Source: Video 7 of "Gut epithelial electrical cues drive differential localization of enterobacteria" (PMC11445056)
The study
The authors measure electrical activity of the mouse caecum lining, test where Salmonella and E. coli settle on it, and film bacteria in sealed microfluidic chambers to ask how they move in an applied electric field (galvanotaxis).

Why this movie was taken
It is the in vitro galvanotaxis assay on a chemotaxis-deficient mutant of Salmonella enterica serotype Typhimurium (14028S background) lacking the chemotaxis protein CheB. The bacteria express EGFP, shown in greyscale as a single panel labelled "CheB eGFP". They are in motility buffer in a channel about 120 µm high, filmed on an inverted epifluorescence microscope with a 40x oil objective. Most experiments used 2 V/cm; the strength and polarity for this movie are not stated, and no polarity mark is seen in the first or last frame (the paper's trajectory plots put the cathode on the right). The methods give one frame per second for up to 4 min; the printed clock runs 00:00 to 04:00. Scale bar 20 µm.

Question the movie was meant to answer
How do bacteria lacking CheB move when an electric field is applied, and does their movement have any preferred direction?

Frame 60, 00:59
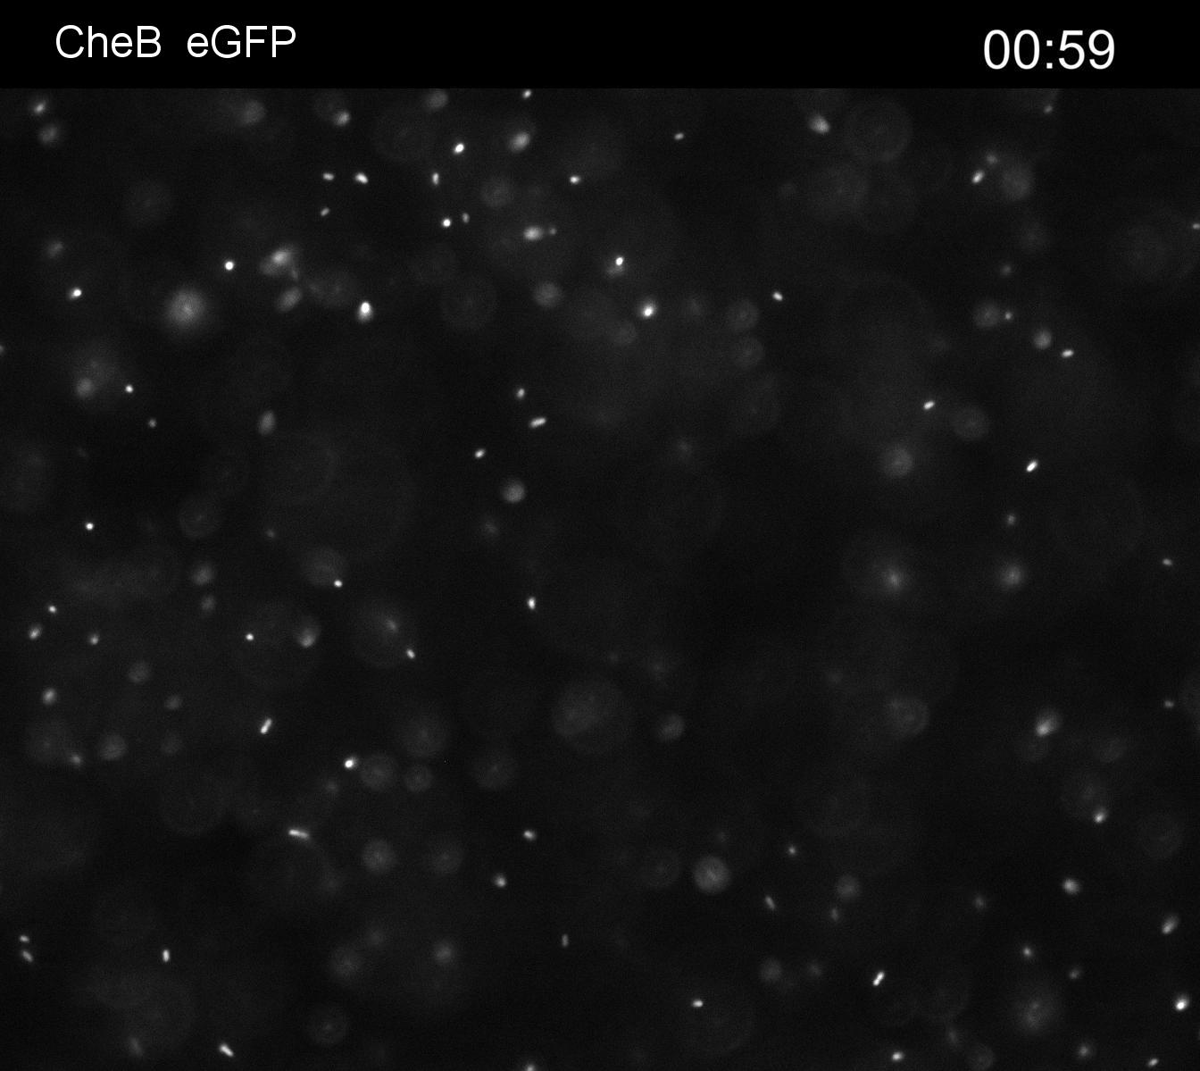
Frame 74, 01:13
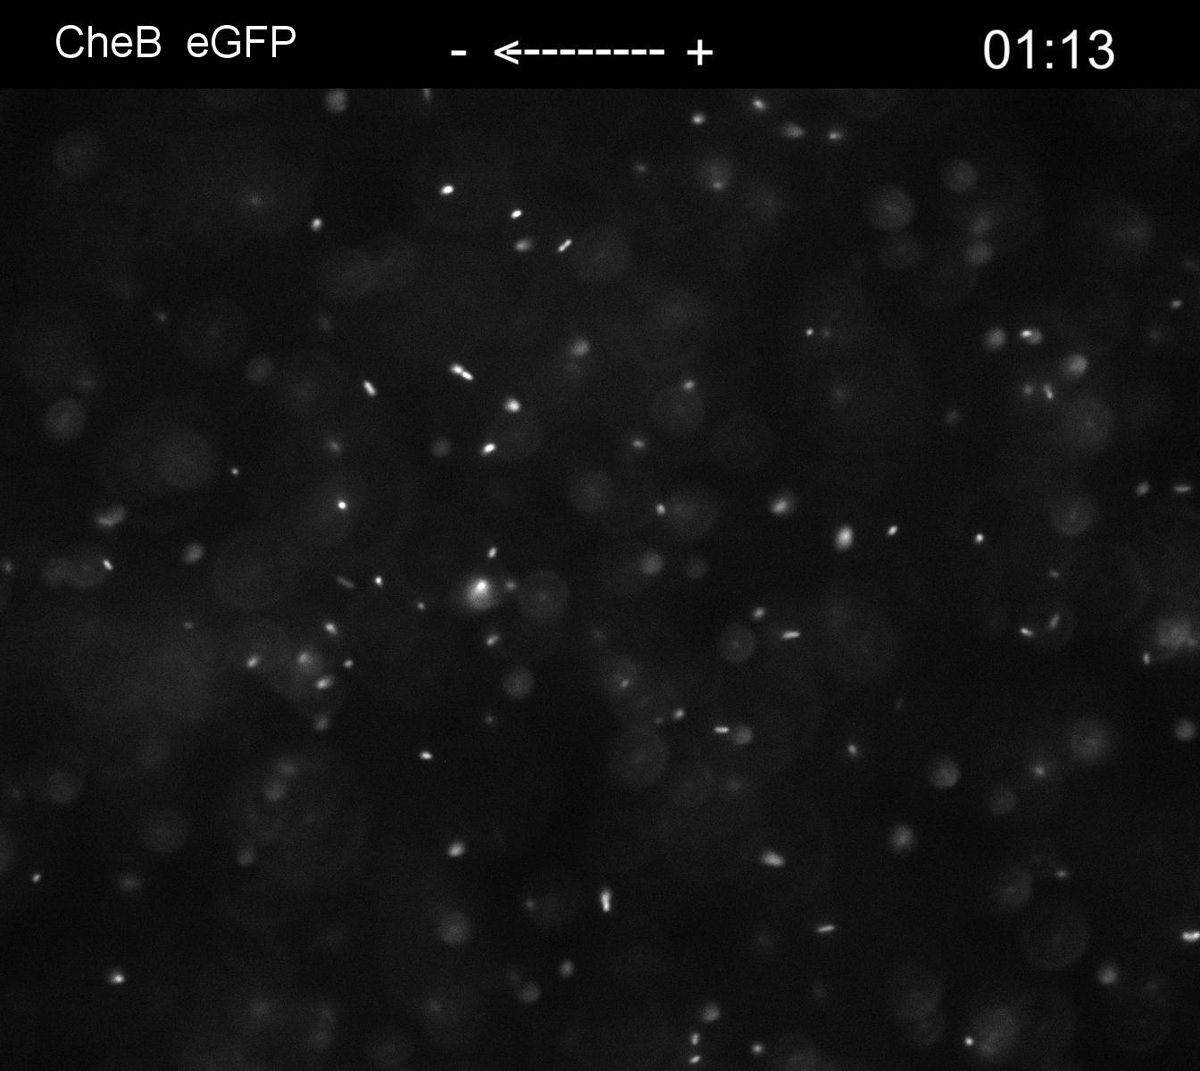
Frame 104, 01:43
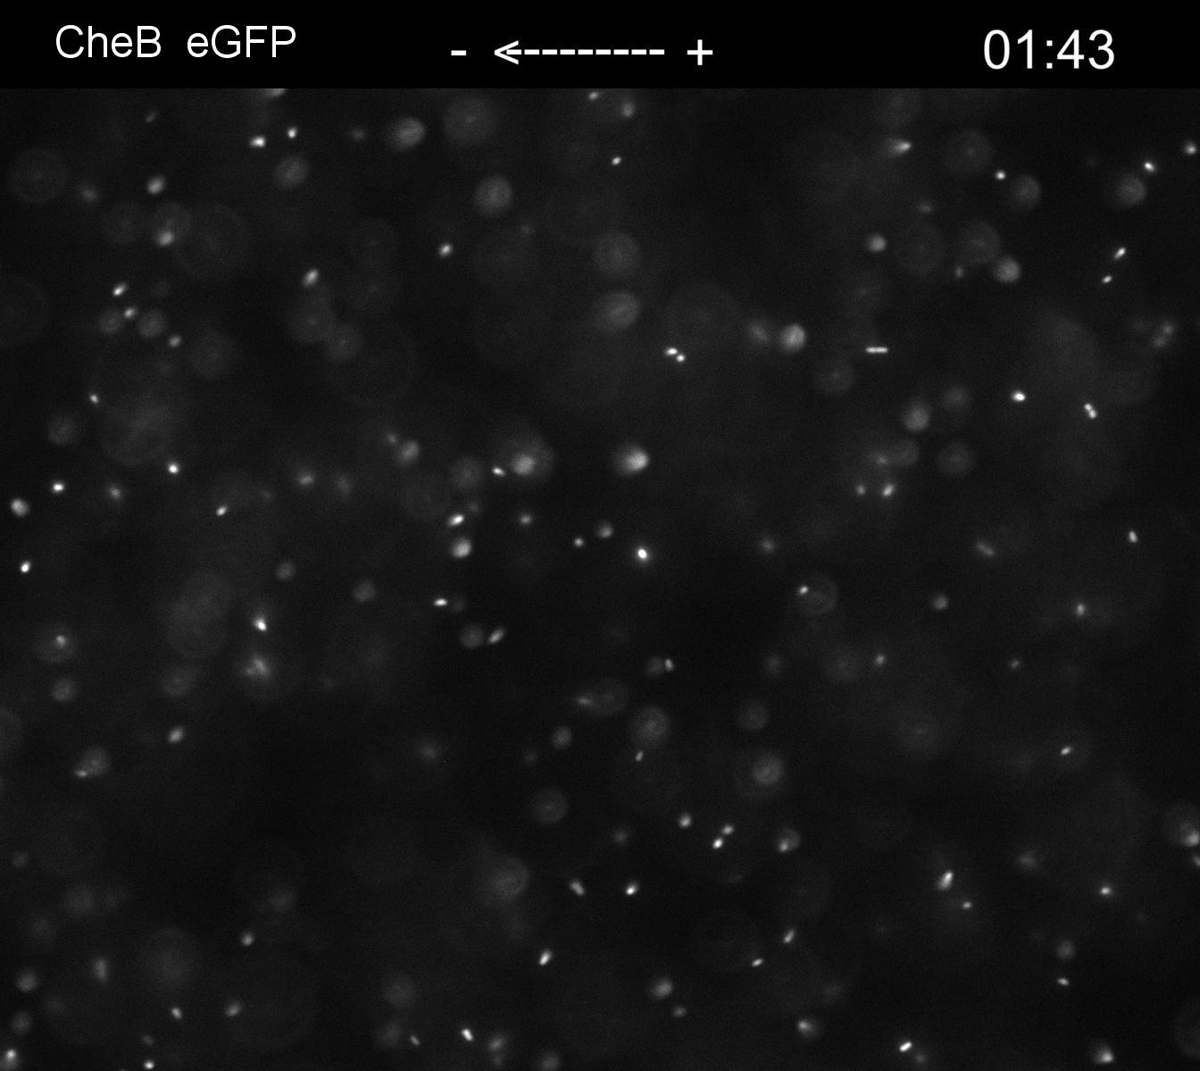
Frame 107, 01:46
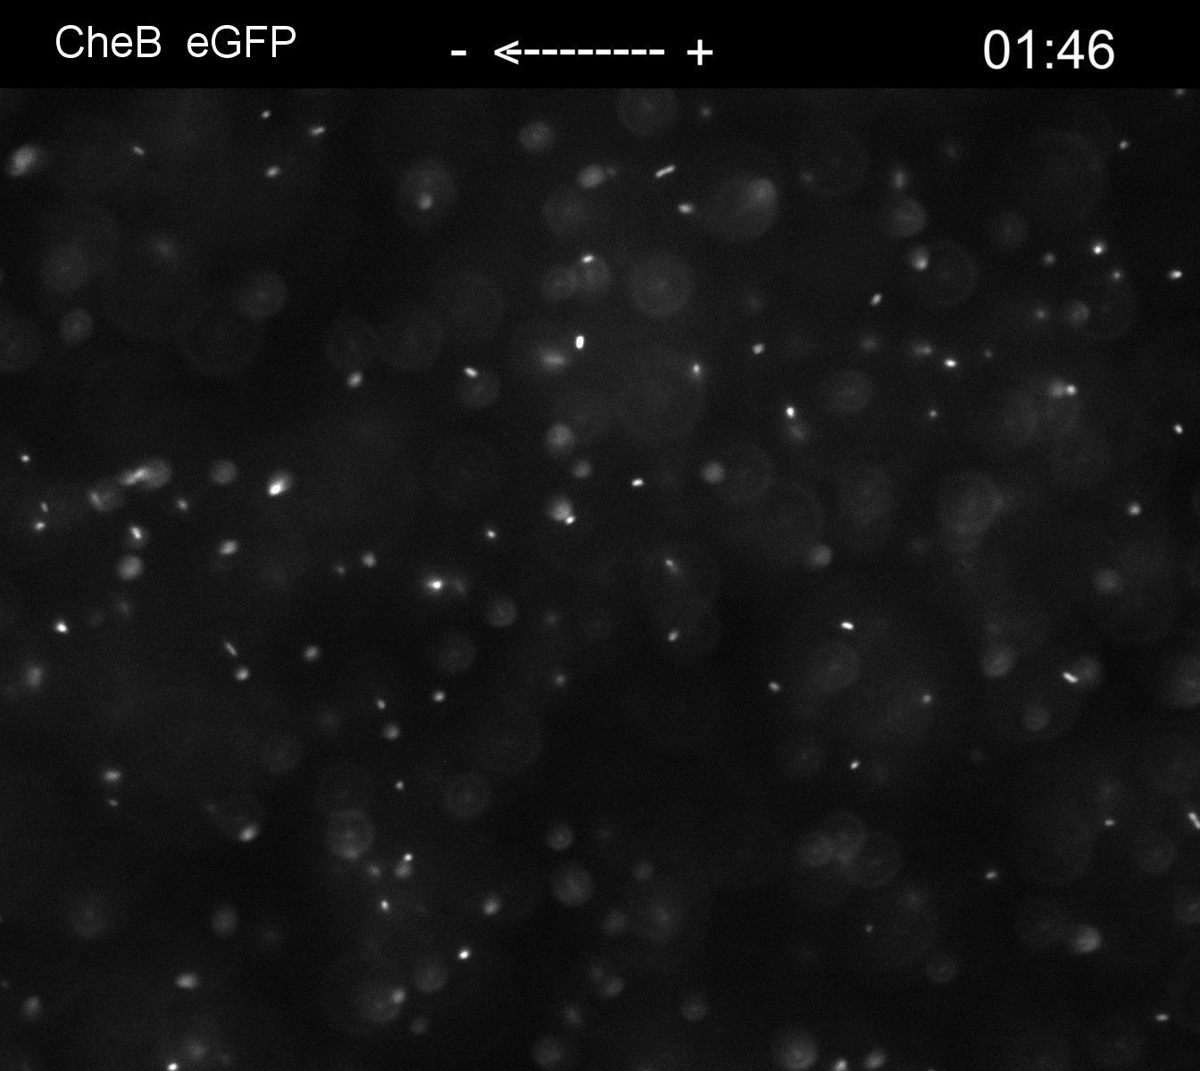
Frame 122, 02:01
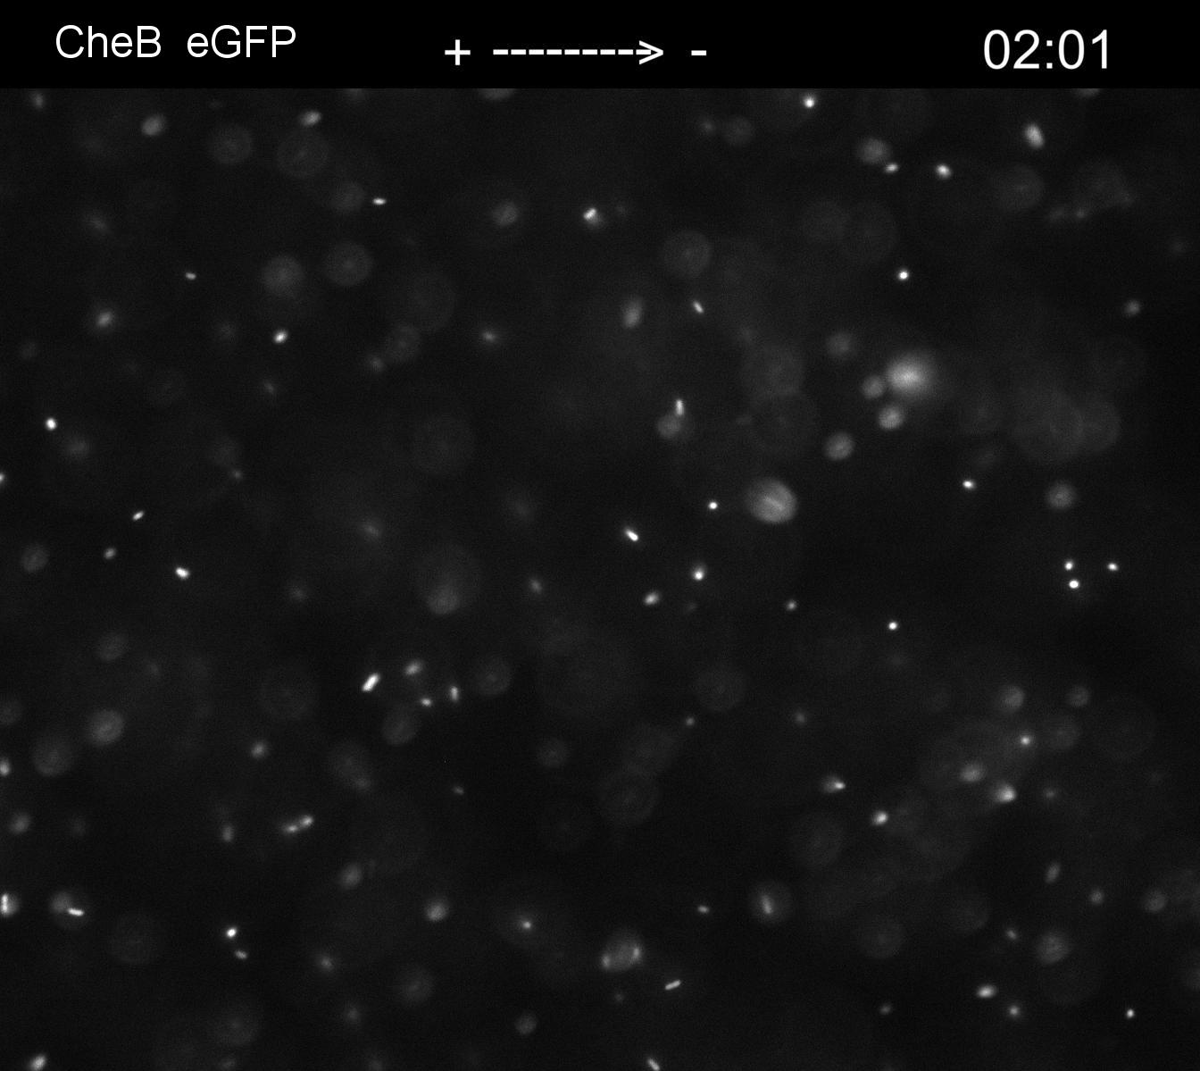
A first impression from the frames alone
CheB-deficient cells drift cathodeward and reverse in a fraction of a second, which suits passive electrokinetic carriage better than sensory steering. Frames: field-free wandering changes to cathodeward drift of about 12 µm/s between 00:59 and 01:00. The drift reverses between 01:59 and 02:00, and the first reversed step places the turn about 0.2 s after 01:59. It stops about 02:59 with no rebound or after-drift. Established: electroosmotic and electrophoretic drift follow the field almost instantly, whereas turning swimming cells takes reorientation time. Inference: what is called galvanotaxis in this mutant may be mainly carriage by flow, net of surface-charge electrophoresis. That would change how an 'adaptation not needed' result is read.

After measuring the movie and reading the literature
Non-swimming Salmonella carried by an electric field
In one movie, CheB-deficient Salmonella only jiggle like inert particles before and after the electric field, yet 642 of 645 tracks run to the negative side while it is on, which looks like passive carriage rather than steered swimming, although killed cells were never filmed.

What could not be tested comes first. No movie shows killed or paralysed cells of this strain in suspension. The nearest control, flagella-less cells, does not drift, which speaks against passive carriage, though nearly all look stuck to the floor.

A bacterium that steers should swim to begin with, need time to turn, and travel along its body. In this one movie the CheB-deficient Salmonella show none of that clearly.

Without field the cells jiggle, with a diffusion constant near 0.2 µm²/s, as a dead rod of that size would (inference). I looked for missed swimmers by comparing every pair of detections with chance. The excess is zero within 1-2% between 3.6 and 20 µm/s, where adding 10% artificial swimmers gives a clear signal, so fewer than about 5% run.

With field, 642 of 645 tracks move to the cathode at about 11 µm/s, and an unbiased count places 70% of detections in that stream against 2-5% going the other way. The first reversed step puts the turn about 0.15 s after 01:59. The stop is slower than the first reader said: speed fades over about two seconds. Ten rods lying across the field ran as fast as 44 lying along it, and oblique rods did not slip along their axis.

Not everything fits inert carriage. In the field, sideways wandering grows faster and is more persistent, even after correcting camera tilt, and rods align mildly. Shear, blur or weak swimming could each contribute.

The observation is confirmed. Passive carriage is my best reading, at 80%; electroosmotic flow as the carrier is inferred, at 60%. The paper excludes flow because the chamber is sealed, but sealing makes flow recirculate. Its stated current implies a dilute buffer in which glass could drive this speed.

Other movies are mixed. Wild-type Salmonella behave alike, and E. coli in the same chamber go to the anode, which needs different electrophoresis on top of flow. Beads go to the labelled cathode, contrary to the text, at only 0.36 µm/s. B. subtilis barely moves.

The claim covers this mutant in this chamber. If the cells were not swimming, the movie cannot show that adaptation is unnecessary for galvanotaxis. It does not touch the tissue result, where the mutant matched wild type and the flagellar mutant did not. Nearest opened paper: the source itself. Decisive test: suspended killed and motor-paralysed cells, filmed fast at several depths in bare and coated channels.

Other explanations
1. Flagella-driven swimming to the cathode (paper's model), perhaps switched on by the field. About 13%. For: flagella-less cells do not drift; extra persistence and mild alignment in field; fixed-stain flagella on the anode side (Ext. Fig. 6). Against: no runners before or after, full speed within a frame or two, turn in about 0.2 s, crosswise rods as fast as lengthwise ones (n=10 vs 44), no axial slip.
2. Incessant tumbling turned into running by the field (expected of a CheB mutant). Included above; wild type is also diffusive field-free, so it is not needed.
3. Leak, pressure flow or stage drift. About 2%. Against: field-free mean velocity zero, sign flips with polarity; stuck cells in Video2 stay put.
4. Electrophoresis of net-positive cells. About 5%; a passive alternative with the same kinetics, against the stated negative charge.
5. Splice or frame-rate error. No splice seen; absolute speed does rest on the printed clock and bar.

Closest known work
Nearest opened: PMC11445056 (source). Same movie and direction; it reads steered swimming and excludes flow. New here: the mutant is not swimming when filmed, its reversal time, its indifference to body axis.
PMC8247933 (passages opened): electroosmosis review; water goes anode to cathode, particle velocity is flow plus electrophoresis. Same principle, no bacteria.
PMC6189992 (passages opened): E. coli and P. aeruginosa under current, E. coli below 0.1 µm/s; mentions electro-osmotic forces. No reversing drift or mutant.
PMC11707311 (not opened, abstract only): electroosmosis and electrophoresis of polystyrene and yeast.
PMC177773 (recalled id for the Adler-group galvanotaxis paper) is not in the open collection, so untested; older closed literature may already hold this.
Searches in checks found no such re-analysis.

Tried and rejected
My first runner test did not correct for spatial clustering, which fakes an excess at 80-160 px; replaced by checks. The a check tracker could not start fast field-free tracks, so its 706 of 706 slow tracks are not evidence of no swimming. Camera tilt explains only part of the extra transverse variance. Shear in depth: two speeds persist in the sharpest third, but depth is unmeasured. Same-cell speed through reversal: only 4 matches, consistent. Sharp-image whole-frame correlation unreliable in field. A check printed nothing; rerun as 16. Video2 speed not converted: no scale bar found. Video3 measured by correlation, not tracks, so zero peak there does not exclude swimmers. Bead diffusion is lower than a free 1 µm bead would give; size and depth unknown.

